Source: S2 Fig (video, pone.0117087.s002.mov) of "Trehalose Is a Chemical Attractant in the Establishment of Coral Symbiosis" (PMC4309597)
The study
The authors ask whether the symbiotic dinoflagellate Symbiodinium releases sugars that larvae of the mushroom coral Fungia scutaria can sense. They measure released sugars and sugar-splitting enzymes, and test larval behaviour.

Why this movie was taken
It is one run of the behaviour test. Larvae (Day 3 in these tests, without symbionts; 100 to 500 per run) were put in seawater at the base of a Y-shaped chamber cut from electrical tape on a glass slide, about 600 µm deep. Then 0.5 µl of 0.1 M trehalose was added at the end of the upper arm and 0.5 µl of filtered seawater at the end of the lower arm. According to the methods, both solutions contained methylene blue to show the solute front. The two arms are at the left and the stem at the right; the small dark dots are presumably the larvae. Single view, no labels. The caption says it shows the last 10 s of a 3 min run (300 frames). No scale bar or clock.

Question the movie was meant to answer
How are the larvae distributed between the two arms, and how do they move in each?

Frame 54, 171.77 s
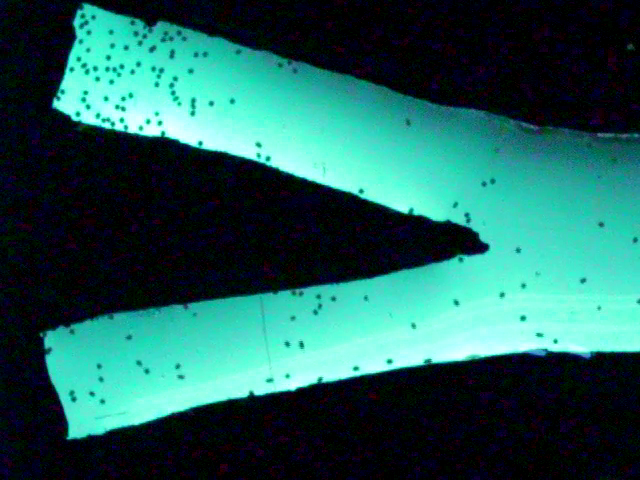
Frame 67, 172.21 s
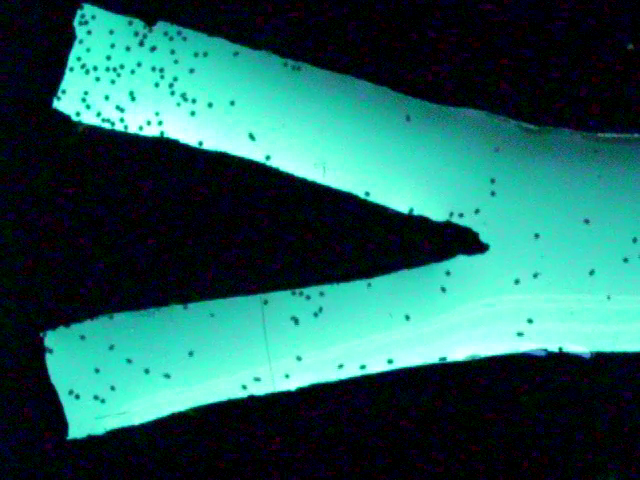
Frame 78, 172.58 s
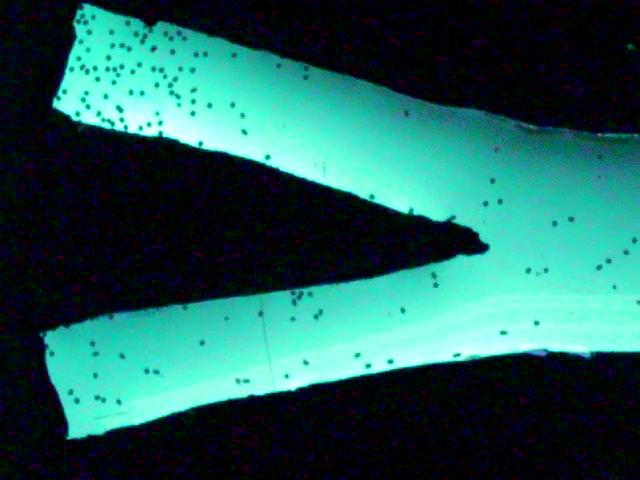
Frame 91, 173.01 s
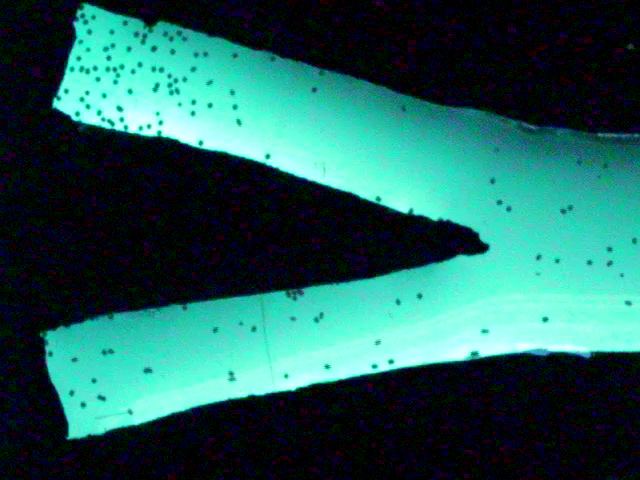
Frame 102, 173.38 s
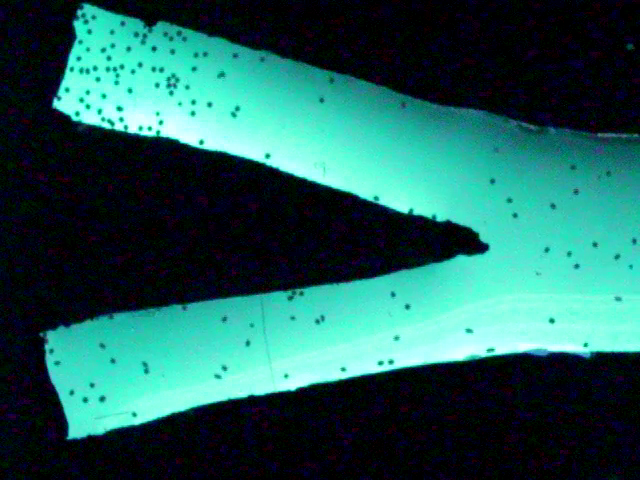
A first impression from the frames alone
The arms may differ mainly in how rarely larvae restart, not in how often they stop. Frames: at least three seawater-tip larvae stop in view. One stops near 171.7 s and stays, one pauses near 177.4 s for about a second and sets off again, and one slow glider halts near 178.5 s and rests to the end. About four larvae are seen to stop in the trehalose cluster over the same 10 s. Inference: observed stops are similar in number, yet the resting fraction differs greatly. A rest-swim switch in which sugar mainly lowers the restart rate would give this. The stop counts are small, and the number of swimmers at risk in each arm was not measured.

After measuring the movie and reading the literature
Sugar makes coral larvae stop and stay stopped
In this one run, larvae resting near the sugar seldom swam off again (2 of 89 rests), but those still swimming there also seemed to stop more often, and crowding cannot be separated from the sugar.

What the clip cannot show comes first. Larvae beside the sugar are also crowded, and when only isolated resting larvae are compared, those beside sugar stay no better than those in the other arm: 45% against 63% of positions still occupied after 4 s. Against that same arm, neither the stop rate (p=0.056) nor the departure rate (p=0.12) is settled. The proposed mechanism, a switch in which sugar mainly lowers restarting, is therefore untested rather than supported.

The sightings themselves hold. All three seawater-tip stops are where and when they were said to be. In the sugar tip four endings are clear stops and a fifth is unresolved. But equal numbers are not equal rates: there were 32 mover-seconds beside sugar and 104 in the seawater tip. Four stops in 32 seconds, against seven to nine in 332 across the three seawater tips of both movies, is about five times as frequent (p=0.012-0.023), though against the control movie's upper tip alone it is three times and not significant (p=0.12). Stopping is thus probably not equal in the two arms, contrary to the first reader's title.

Leaving is rare beside the sugar: two departures from 89 rests of at least one second, against four from 24 in the three seawater tips (rate ratio 0.10, p=0.008). A looser definition gave a far larger contrast, which I no longer lean on. Which of the two changes is larger depends on whether short creeps count as swimming. Creeping and the lower speed of sugar-tip movers also fit graded slowing. Close neighbours go with longer rest in the sugar tip and in the control upper tip, and a subset already feeding or stuck would look the same, since 70 of the 89 rests run to the end of the film.

The paper already says that larvae meeting trehalose stop, round up, sink and begin feeding; Figure 2 plots arm counts only. What is left as new is a rough pair of rates from one run. The nearest other paper opened, on worm larvae and diatom films, uses a similar speed threshold for another animal. A small correction to the text does stand: in the seawater tips of these two movies larvae did not 'swim constantly' but rested in 27-50% of the interior time tracked. Several full three-minute sugar runs, at low larval density, would decide the balance.

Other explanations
(a) Sugar changes only the restart rate, normal stopping: about 15%. Pooled stop test is against it (p=0.012-0.023); the control upper tip alone is not (4 stops in 94.8 s, ratio 3.0, p=0.12).

(b) Crowding or contact holds larvae, with sugar acting first to gather them: about 35% as a main contributor to the low restart rate. Beside sugar, 4 s persistence falls from 0.84 (neighbour under 9 px) to 0.76 to 0.45 (over 13 px), and the control upper tip shows a similar fall, 0.68, 0.61, 0.22. Part of this is chance: nearby dots refill sites (chance 0.23 to 0.08). Against: control larvae in the same neighbour class under 13 px left once in 46 s against 2 in 546 s, right direction but p=0.21.

(c) Graded slowing rather than a two-state switch: about 30%, may coexist. Sugar-tip movers have a median 15-21 px/s against 27-32 in seawater tips, and many creep.

(d) A non-moving subset already feeding, stuck or damaged: about 35%, may coexist. 70 of 89 rests beside sugar run to the film end. Newly stopped larvae gave 0 restarts in 43 rest-s in one setting but 3 in 84 in another.

(e) Place: the control upper tip rests more than its lower tip (0.50, 0.29), so part of the contrast may be the arm.

(f) Tracking artefact: explains several stops and restarts inside the cluster, not the 0.96 resting share.

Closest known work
PMC4309597 (source, opened in passages): the same stop-and-stay response in the same movie; what is left as new is only the rough split into two rates with denominators. PMC13641892 (opened in passages): Platynereis larvae on diatom biofilm, video tracks split by a speed threshold into crawling and swimming, with a cue changing the proportion; other animal and cue, no stop/restart rates in the passages read. PMC7572417 (abstract in search only): tracked coral larvae with a step-down response to light. Arrest by a dissolved cue in nudibranch larvae (Phestilla) is from memory only; one search did not return it.

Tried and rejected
Wall texture was first detected as larvae; detections within 5 px of walls were dropped. Entry-and-fate by tracks lost most larvae. Track-based stop counts in the cluster (6-19) were rejected because swimmers passing over static larvae took their identity. The mover detector was replaced as the event count by an eye check of endings in both movies, because it had missed S4 in the sugar tip, 2 of 3 stops in the seawater tip and 2 in the control upper tip (u5, u6), and because my first count had supplemented by eye only the seawater tip. That raised control-upper stops from 2 to 4; 0-2 in the control lower tip stay unresolved. The eye check was not blind. Mover-seconds still come from the detector and miss slow gliders. The earlier restart contrast (2 in 600 s against 5 in 28 s) shrank to 2 in 583 against 1 in 24.5 when rests had to last 1 s.

